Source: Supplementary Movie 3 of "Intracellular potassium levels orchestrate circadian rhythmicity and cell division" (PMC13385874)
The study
The authors change intracellular potassium in a marine alga and in mouse fibroblasts, and examine circadian clock gene rhythms, cell division and the relation between the two. Caesium (Cs+) is one of their tools: it competes with potassium for the same transport machinery.

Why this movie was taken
It is the caesium chloride member of a set of three (control, 4-AP, CsCl). Rapidly dividing NIH 3T3 mouse fibroblasts, not circadian-synchronised, carry the FUCCI-2A cell cycle reporter: a tagged Cdt1 fragment (mKO2) accumulates in G1, and a tagged Geminin fragment (imaged in the E2-Crimson channel) in S/G2/M. In the frames nuclei are yellow-orange or blue; yellow-orange is probably Cdt1 and blue Geminin, but the colour key is not stated. The line also carries Rev-Erbα-Venus; whether it is displayed is not stated. Cells were plated at about 7% confluency in 12 mM CsCl and kept at 37 °C for 36 h before imaging. Single panel, 10x objective, one frame every 18 min, printed clock 0 to 135 h. No scale bar.

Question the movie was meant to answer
How do individual cells progress through the cell cycle and divide over several days in 12 mM CsCl?

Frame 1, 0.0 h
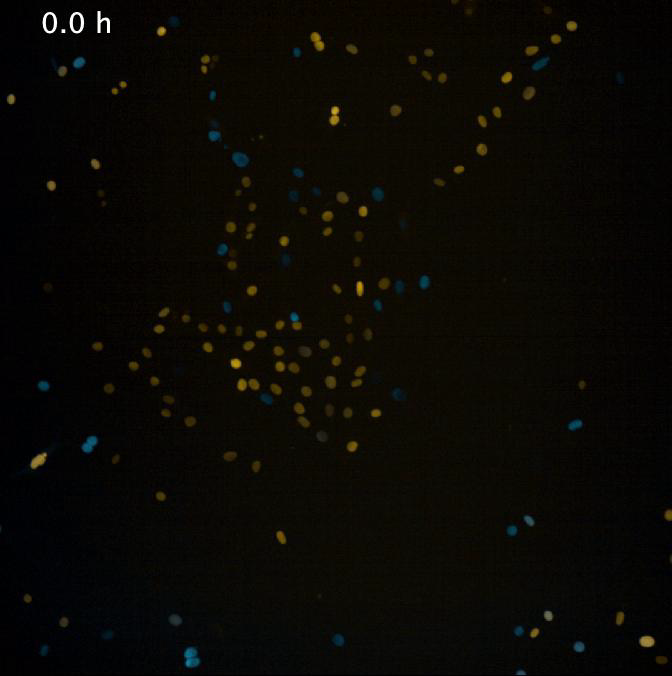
These NIH 3T3 fibroblasts report their cell cycle position through regulated protein destruction. In FUCCI systems generally, the Cdt1 fragment builds up in G1 and is degraded as S phase begins, while the Geminin fragment accumulates through S/G2/M and is destroyed by APC/C around mitotic exit and through G1. Each nucleus should therefore swap Cdt1 for Geminin at G1/S, then divide into two daughters that regain Cdt1. Potassium gradients, maintained by the Na+/K+-ATPase and channels, set membrane potential and cell volume, and both can influence proliferation. Cs+ competes for that transport, so the movie asks whether cells still cycle, and how fast, when potassium handling is disturbed.

After 36 h in CsCl the population is asynchronous but weighted toward G1: taking the probable marker assignment, about 72% of nuclei carry Cdt1 and a quarter carry Geminin, with the G1 excess strongest in the loose central colony. A few paler nuclei seem to carry both markers, probably at G1/S. The untreated movie of the set starts with nearly the same share, about 67% Cdt1, so this G1 weighting is no sign that Cs+ holds cells in G1. Touching Cdt1 pairs may be recent sisters or simply neighbours. Growth space remains plentiful, so crowding is unlikely to limit most cells yet.

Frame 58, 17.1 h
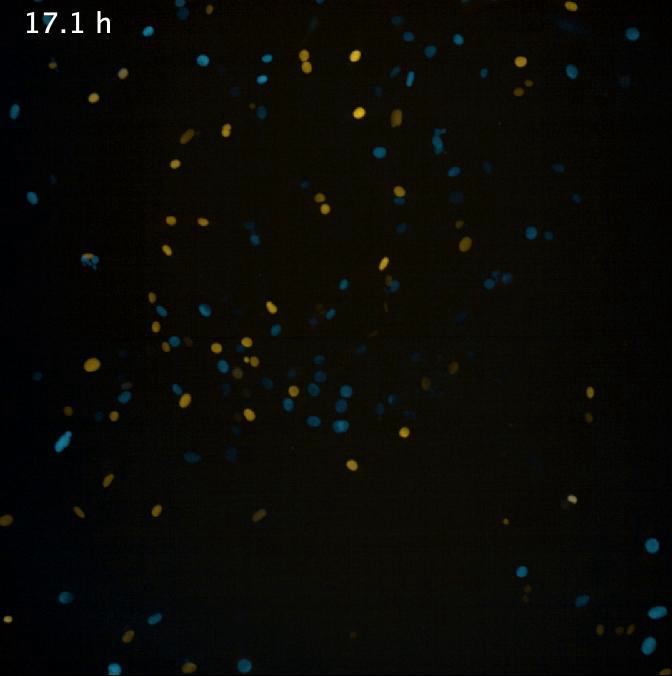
Many of the cells that sat in G1 have entered S phase, so G1 predominance under Cs+ was not a stable arrest. In the central colony, Cdt1 nuclei give way to Geminin nuclei from about 3 h onward, first toward its lower right side, and across the field the Cdt1 share falls from about 72% to 45%. The untreated field shows a similar fall over the same hours, so Cs+ does not obviously delay this first wave. Many nuclei carry only faint Geminin, as expected soon after G1/S; in the original Fucci design, SCF-Skp2 clears the Cdt1 fragment then (PMC10958192). Exit is uneven: one bright, elongated nucleus in the colony keeps Cdt1 for all 17 h.

Mitotic exit already looks faulty. A Geminin cell at the left is compact and bright until about 5 h, breaks into a chain of lobes by 5.7 h, keeps Geminin in them until about 9 h and leaves only tiny, faint Cdt1 bodies. An upper-left cell and two in the colony follow the same order between 6 and 10 h. In untreated cells of the set, Geminin spreads through the rounding cell, separates into two bodies and clears within about an hour. Failed chromosome segregation with nuclei re-forming as lobes probably explains the Cs+ sequence; death remains possible for cells whose remnants vanish.

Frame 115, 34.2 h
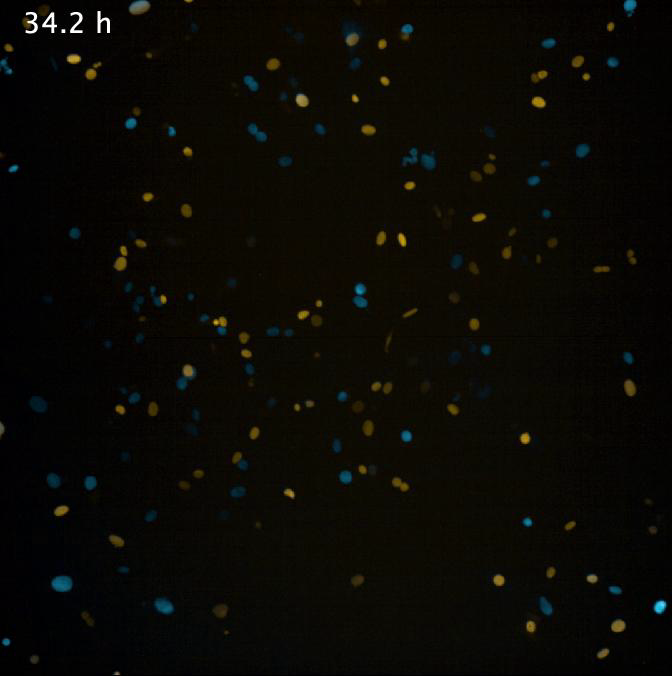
Some fibroblasts now pass from Geminin back to Cdt1 under Cs+, but without a clean division. In the lower centre of the colony, neighbouring Geminin nuclei become a many-lobed cluster by 22.5 h that keeps Geminin until about 25 h, then leaves several small, unequal Cdt1 bodies by 26 h. In the lower left one cell shows the sequence best: a compact, bright Geminin nucleus at 27.9 h spreads into lobes by 28.5 h, stays a Geminin-positive chain for about 2.5 h, carries faint mixed signal at 31.5 h, and becomes a single lobed Cdt1 nucleus from 32.1 h that draws together by 34.2 h. The cell has returned to G1 with its chromosomes in one irregular nucleus. That is what mitotic slippage or failed cytokinesis predicts, and it would leave the cell with doubled DNA, although DNA content is not shown.

Another large nucleus farther out keeps Cdt1 until about 26 h, turns mixed near 28.5 h and carries Geminin by 31 h without dividing. That is a G1/S crossing, and it supports the assumed marker assignment. Timing stays uneven: the elongated Cdt1 nucleus noted earlier probably still has not switched. With the two phases roughly balanced, a uniform block at one phase is unlikely; the fault seems to lie in completing mitosis.

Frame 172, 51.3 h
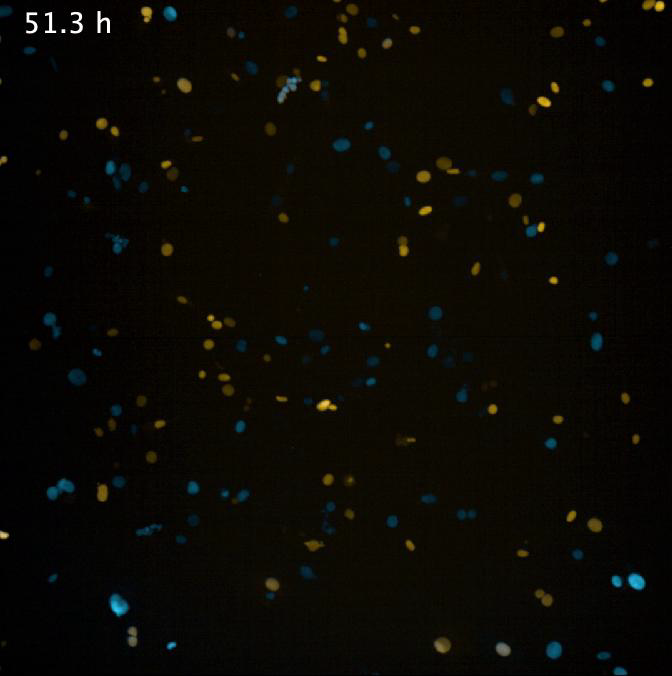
Fibroblasts still cross G1/S under Cs+, but mitosis now takes hours and ends in lobes. In the lower left, one Cdt1 nucleus turns mixed by about 38 h, carries Geminin by about 40 h and is still Geminin-positive near 51 h, while its neighbour keeps Cdt1 for the whole interval: G1 exit is set cell by cell.

Several Geminin cells on the left side form chains of lobes rather than two daughters. One holds its lobes from 42.6 h to about 45 h; another becomes lobed at 46.2 h and is still a Geminin-positive chain at 51.3 h. A third breaks up at 42.6 h and clears by 44 h; a small Cdt1 body beside it was there beforehand, so the later pair is not evidence of division. In the upper centre, a large nucleus finishes its switch to Geminin by 46.2 h, then is lobed from 47.7 h to the end of the interval. Failed segregation with late Geminin clearance fits best, though dying cells can fragment too.

Several unusually large nuclei near the lower edges hold Geminin for all 17 h, one of them brightening and becoming lobed. They are probably delayed before mitosis, or polyploid. Nuclei rise from about 135 to only 160 by 51 h, while the untreated field reaches about 900, so few divisions yield two daughters.

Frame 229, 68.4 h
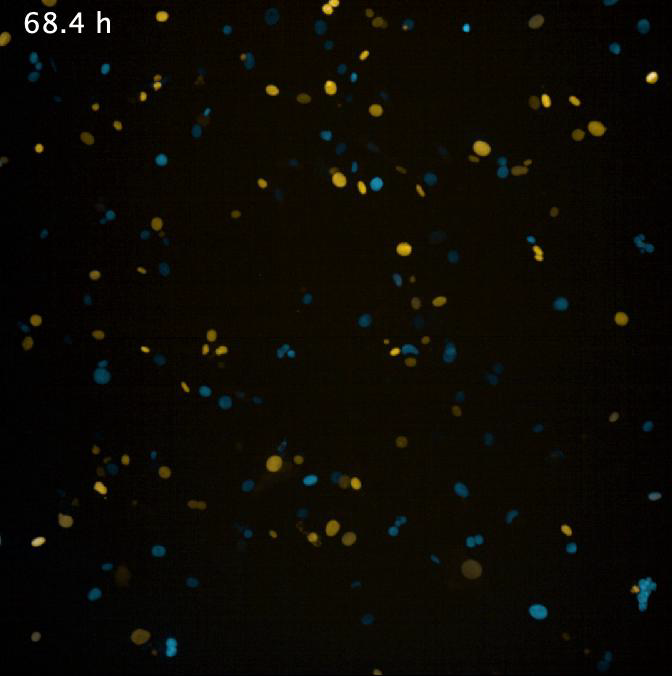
An upper-centre fibroblast returns to G1 after a failed mitosis. Its lobed nucleus, still mostly Geminin-positive at 52 h, contracts to a compact body carrying both signals by 53.4 h, then carries Cdt1 alone. From about 58 h this body rounds up, enlarges and brightens, and by 68.4 h it is apparently one of the largest Cdt1 nuclei in the area. APC/C clearance of Geminin followed by Cdt1 build-up in one undivided nucleus fits mitotic slippage; a dying remnant would not regrow.

S-phase entry continues, with G1 length varying even between neighbours. Of two adjacent Cdt1 nuclei there, which had moved together and so need not be sisters, one pales from about 58 h and carries faint Geminin by 61 h; its partner keeps and strengthens Cdt1 through 68.4 h. A large Cdt1 nucleus farther up first enlarges, then turns mixed near 66 h and carries Geminin by 68 h.

A big Geminin nucleus near the lower right edge stays whole until 64.8 h, breaks into large lobes by 65.4 h and is still Geminin-positive at 68.4 h. Untreated cells in the set clear Geminin within about an hour of splitting, so this exit is abnormal; death is not excluded. Nuclear number shows no clear rise in this interval.

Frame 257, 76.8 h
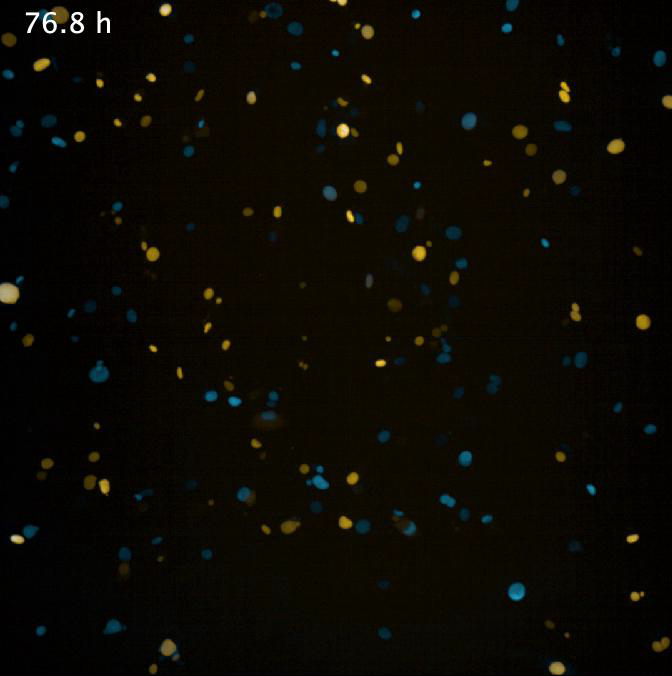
Enlarged fibroblasts remain able to start S phase under Cs+ after a long G1. In the upper centre and upper right, two big Cdt1 nuclei pale from about 71 to 74 h, turn mixed and carry Geminin by 76.8 h, without dividing. A dimmer neighbour crosses sooner, reaching Geminin by about 74 h. Cells that grow through an extended G1 therefore need not be arrested; slow passage or earlier ploidy gain could both explain their size.

Mitotic exit stays disorderly. The lobed cell at the lower right edge loses its Geminin by about 70 h, some 5 h after it broke up, and faint Cdt1 bodies then appear in its place beside a brighter one that was there before: probably delayed exit into small nuclei, though death is possible. An upper-centre Geminin cell breaks into lobes at 69.6 h and disappears by 71 h, without traceable daughters. Another, compact at 71.1 h, spreads by 71.4 h, scatters by 73 h and clears only by about 76 h. Other large nuclei keep Geminin throughout.

Touching Cdt1 nuclei are no proof of division here: an upper-right pair forms between 69 and 71 h when two separate G1 cells meet.

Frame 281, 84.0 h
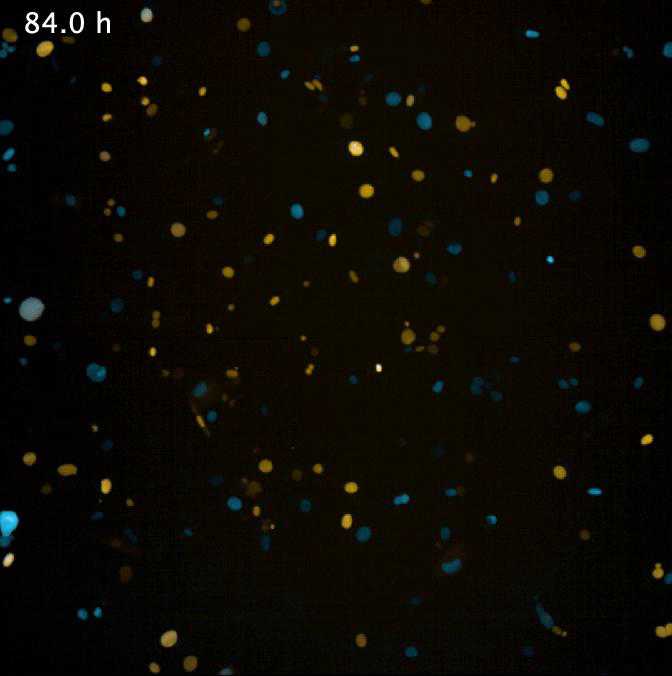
Enlarged fibroblasts keep entering S phase under Cs+, at different speeds. In the upper right, one big Cdt1 nucleus becomes Geminin-dominant by about 81.6 h, and a larger one turns mixed then and carries Geminin by 84 h. The giant nucleus at the left edge slides only from Cdt1-rich to mixed over all 7 h, probably because a large Cdt1 pool is cleared slowly while Geminin builds.

Several Geminin cells fail to show a clean two-way split. The big lower-right nucleus stays essentially round until 81.0 h, becomes a string of unequal lobes by 81.9 h and leaves a faint, stretched Geminin remnant by 84 h; the small Cdt1 bodies next to it were there before, so they are not its daughters. Left of centre, Geminin nuclei break into scattered pieces at 77.7 and 79.5 to 80.4 h, with small faint Cdt1 bodies later nearby. Missegregation and micronucleation would explain this, but so would death. The large Geminin nucleus farther left looks lobed and never divides; a smaller Geminin nucleus apparently lies against it.

One bright central Cdt1 nucleus rounds to a compact spot at 81.6 h but is oval again by 82.5 h and keeps its Cdt1, so a passing shape change fits better than pyknosis.

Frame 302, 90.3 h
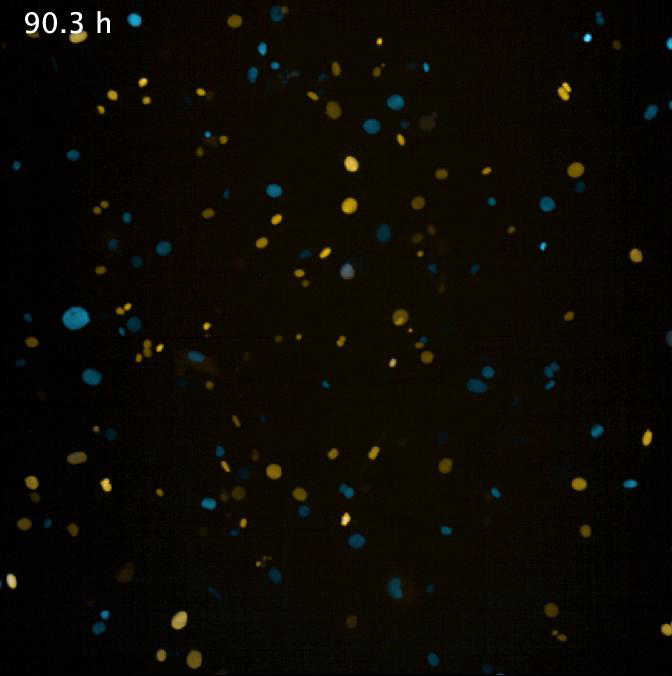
Large fibroblasts continue to cross G1/S under Cs+. The giant nucleus at the left finishes its switch to Geminin by about 87 h and stays whole. A second nucleus above and to its right goes from mixed to Geminin by 88.2 h, and a big central one loses Cdt1 dominance at about 89.4 h. An upper-centre nucleus instead fades until both markers are low, as expected if Cdt1 is cleared before much Geminin builds. Two bright neighbours below it remain in G1.

Mitotic exit still looks abnormal in places. A Geminin nucleus right of centre becomes lobed at 86.7 h, scatters by 87.3 h and is almost gone by 88.5 h, with no traceable daughters. In the lower left-centre, a many-lobed Cdt1 cluster draws together into one round nucleus with a small satellite between about 86 and 88 h. Lobes of one G1 nucleus fusing or bunching after a failed division would explain this, though overlapping nuclei could look similar.

The lobed Geminin nucleus at the left appears smooth once a small neighbouring nucleus moves off it near 85 h, so overlap can imitate lobing. The bright central Cdt1 nucleus that had briefly rounded stays intact and bright, which argues against death.

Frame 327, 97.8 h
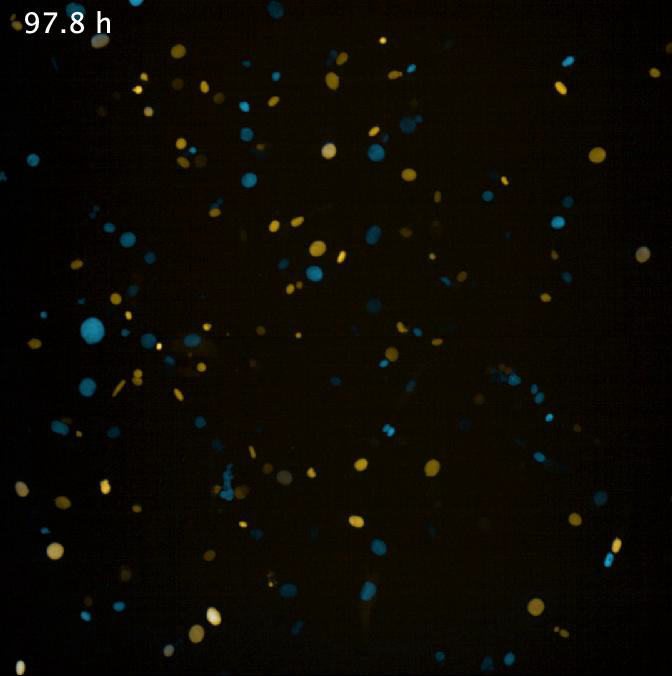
Enlarged fibroblasts are still entering S phase four days into imaging, so sustained Cs+ has not closed G1/S. The mixed central nucleus finishes its switch to Geminin by 92.7 h, and a large one at the lower left goes from pale Cdt1 to Geminin by about 94 h; both stay whole. Another in the lower centre is mixed by 96.6 h, and one of the bright upper-centre Cdt1 cells is paling while its neighbour is not. The compact, bright central Cdt1 nucleus that had once rounded up turns mixed near 94 h and carries Geminin by 95.7 h, so that cell was alive and cycling.

Two small touching nuclei at the left lose Cdt1 together around 95 to 97 h and gain faint Geminin together. Such synchrony suggests close sisters or one binucleate cell sharing a cytoplasm.

Division remains hard to confirm. Right of centre, Geminin nuclei scatter into pieces from 91.2 h and again near 96.6 h. A lower-left-centre cell, whole at 94.2 h, is lobed by 94.8 h and still fragmented and Geminin-positive at 97.8 h, far longer than an ordinary mitosis: probably failed mitosis with late Geminin clearance, or death. The giant left nucleus keeps Geminin undivided, and nuclear number does not clearly rise.

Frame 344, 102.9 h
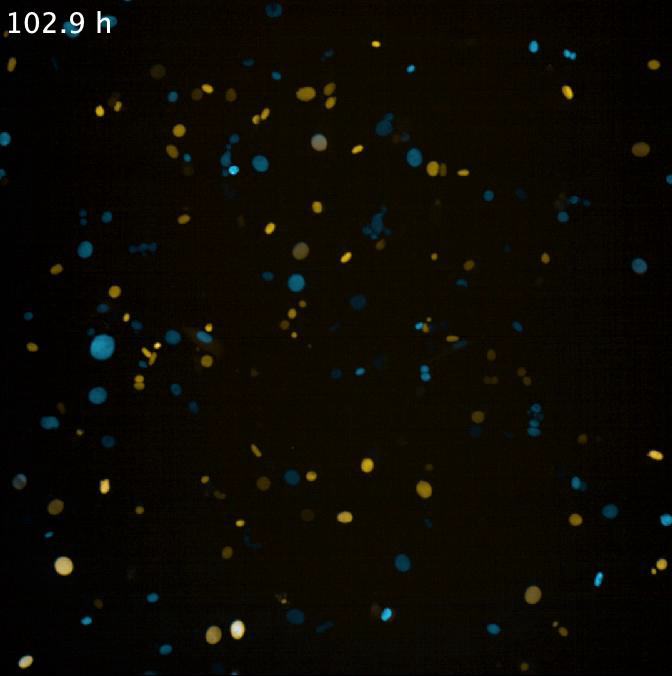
Enlarged fibroblasts still move from G1 into S phase after 100 h under Cs+, while several Geminin cells reach an abrupt, disordered stage. The mixed nucleus at the right edge becomes Geminin-dominant by about 102 h. Of the two bright upper-centre cells, the first is now mixed and its neighbour, which had held Cdt1, pales too, so its long G1 was probably not a permanent arrest. A small upper-left nucleus also crosses, so entry is not limited to large cells.

An oval Geminin nucleus at upper centre is whole at 102.0 h, compact and brighter at 102.3 h, spread at 102.6 h and lobed at 102.9 h: rounding followed at once by re-spreading, as if the cell enters mitosis and leaves it without separating its chromosomes. One at the left breaks into a row over the same hour. In the upper left, one Geminin cell is compact and intensely bright from 101.1 h, arrested in mitosis or dying, as its neighbour fragments. The fragmented lower-left-centre cell clears Geminin by about 100 h, some 5 h after it broke up, and faint, small Cdt1 bodies appear where it was by 101 h, which favours late mitotic exit into small nuclei over death.

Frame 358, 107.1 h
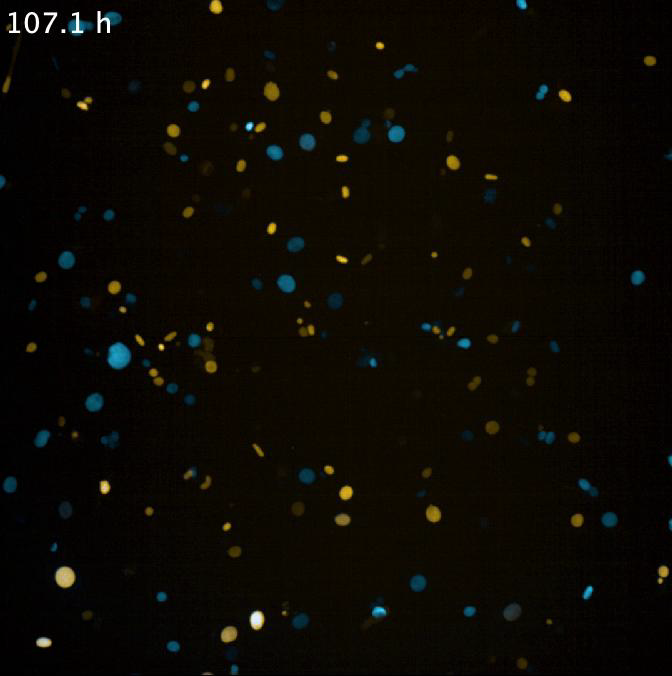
Several large fibroblasts complete G1/S under Cs+, showing that Cdt1 destruction can run ahead of Geminin build-up. Two mixed nuclei in the upper centre, probably the long-G1 cells followed earlier, become Geminin-positive by about 106 h and stay whole. The lower of them dims near 104 to 105 h before Geminin brightens. Near the lower right edge, another large Cdt1 nucleus turns mixed by 107.1 h.

Mitotic exit remains disorderly. Left of centre, a Geminin nucleus is oval at 104.4 h, but by 104.7 h the signal fills a larger, rounder area, as expected when the nuclear envelope opens and Geminin spreads into the cell. It breaks into pieces by 105.3 h and fades by 106.5 h, leaving faint clustered Cdt1 signal by 107.1 h. APC/C clearing Geminin after faulty chromosome segregation would explain this timing, although death is not excluded, and the cell carried diffuse Cdt1-channel signal beforehand. The row of fragments farther up stays Geminin-positive until at least 105.9 h, about 3 h, before fading without traceable daughters, which is slow for normal mitosis.

The compact, bright upper-left Geminin cell persists and moves, now 6 h in that state, so a prolonged mitotic arrest or a dying cell fits better than ordinary mitosis.

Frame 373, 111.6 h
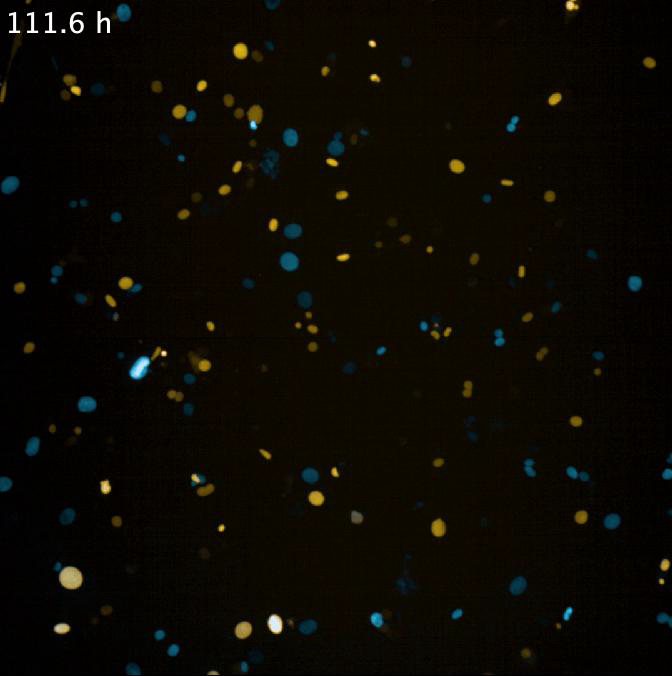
Several Geminin-positive fibroblasts reach the end of S/G2/M close together but leave it in disorder, with no clean two-way split. A bright upper-centre nucleus breaks up by 108.0 h. A neighbour to its left becomes lobed at 109.2 h, scatters into many pieces by 110.1 h and is a fading cluster at 111.6 h. Cells at the left, left of centre and lower right of centre are also broken up at 110.1 h. The first two have largely lost Geminin by 111.0 h; the third leaves a faint remnant. Envelope breakdown, chromosome missegregation and APC/C-driven clearance could produce this, but so could blebbing death, and daughters are not traceable.

The giant left nucleus behaves differently: it shrinks from 110.1 h and is elongated and intensely bright by 111.0 h. Geminin is probably concentrated by collapse or cell rounding, so death or abnormal mitotic entry both fit.

G1/S stays open: the mixed nucleus near the lower right edge becomes Geminin-positive, whereas the large pale lower-left nucleus still carries mainly Cdt1.

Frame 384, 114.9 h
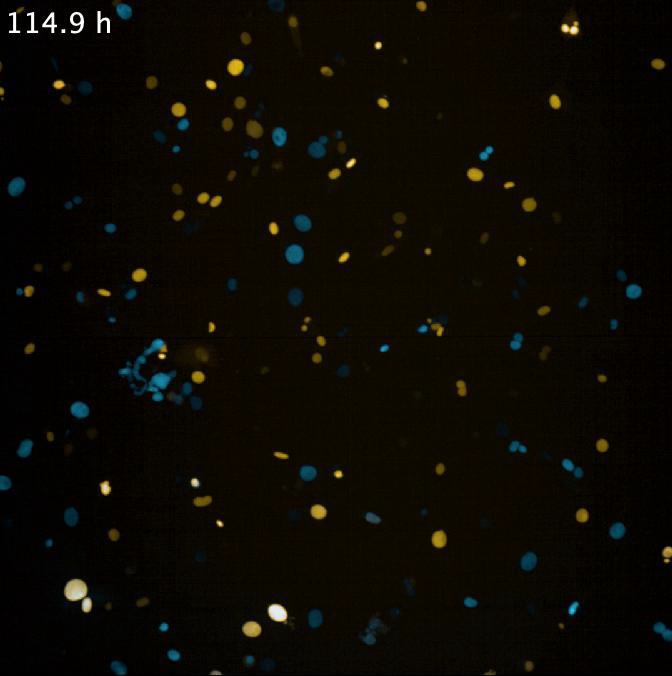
The giant left cell now completes a sequence best explained by failed mitosis. It stays compact and intensely Geminin-bright until 113.7 h, about 3 h in all, spreads abruptly into a dimmer, cell-like patch by 114.0 h, and by 114.9 h resolves into chains of lobes that still carry Geminin. Probably the cell rounded up, could not segregate its large, perhaps polyploid, chromosome set, then flattened again, with re-forming envelopes importing Geminin into many micronuclei. Re-spreading makes simple collapse unlikely, though blebbing death remains possible. Persistent Geminin means that APC/C clearance is not yet complete.

The compact, bright upper-left Geminin cell, unchanged for over 10 h, now does the same: it spreads at 112.2 h and is a cluster of lobes by 112.8 h. Release after so long fits a prolonged mitotic arrest ending in slippage better than a static dead cell. A small bright Geminin cell at lower centre is compact until 112.5 h, diffuse by 112.8 h, lobed from 113.1 h and fading by 114.9 h. The scattered upper-centre cluster clears by 112.2 h.

A mixed nucleus right of centre becomes Geminin-dominant, so G1/S remains open. The large lower-left nucleus still holds Cdt1; its new neighbour migrated in, not a daughter.

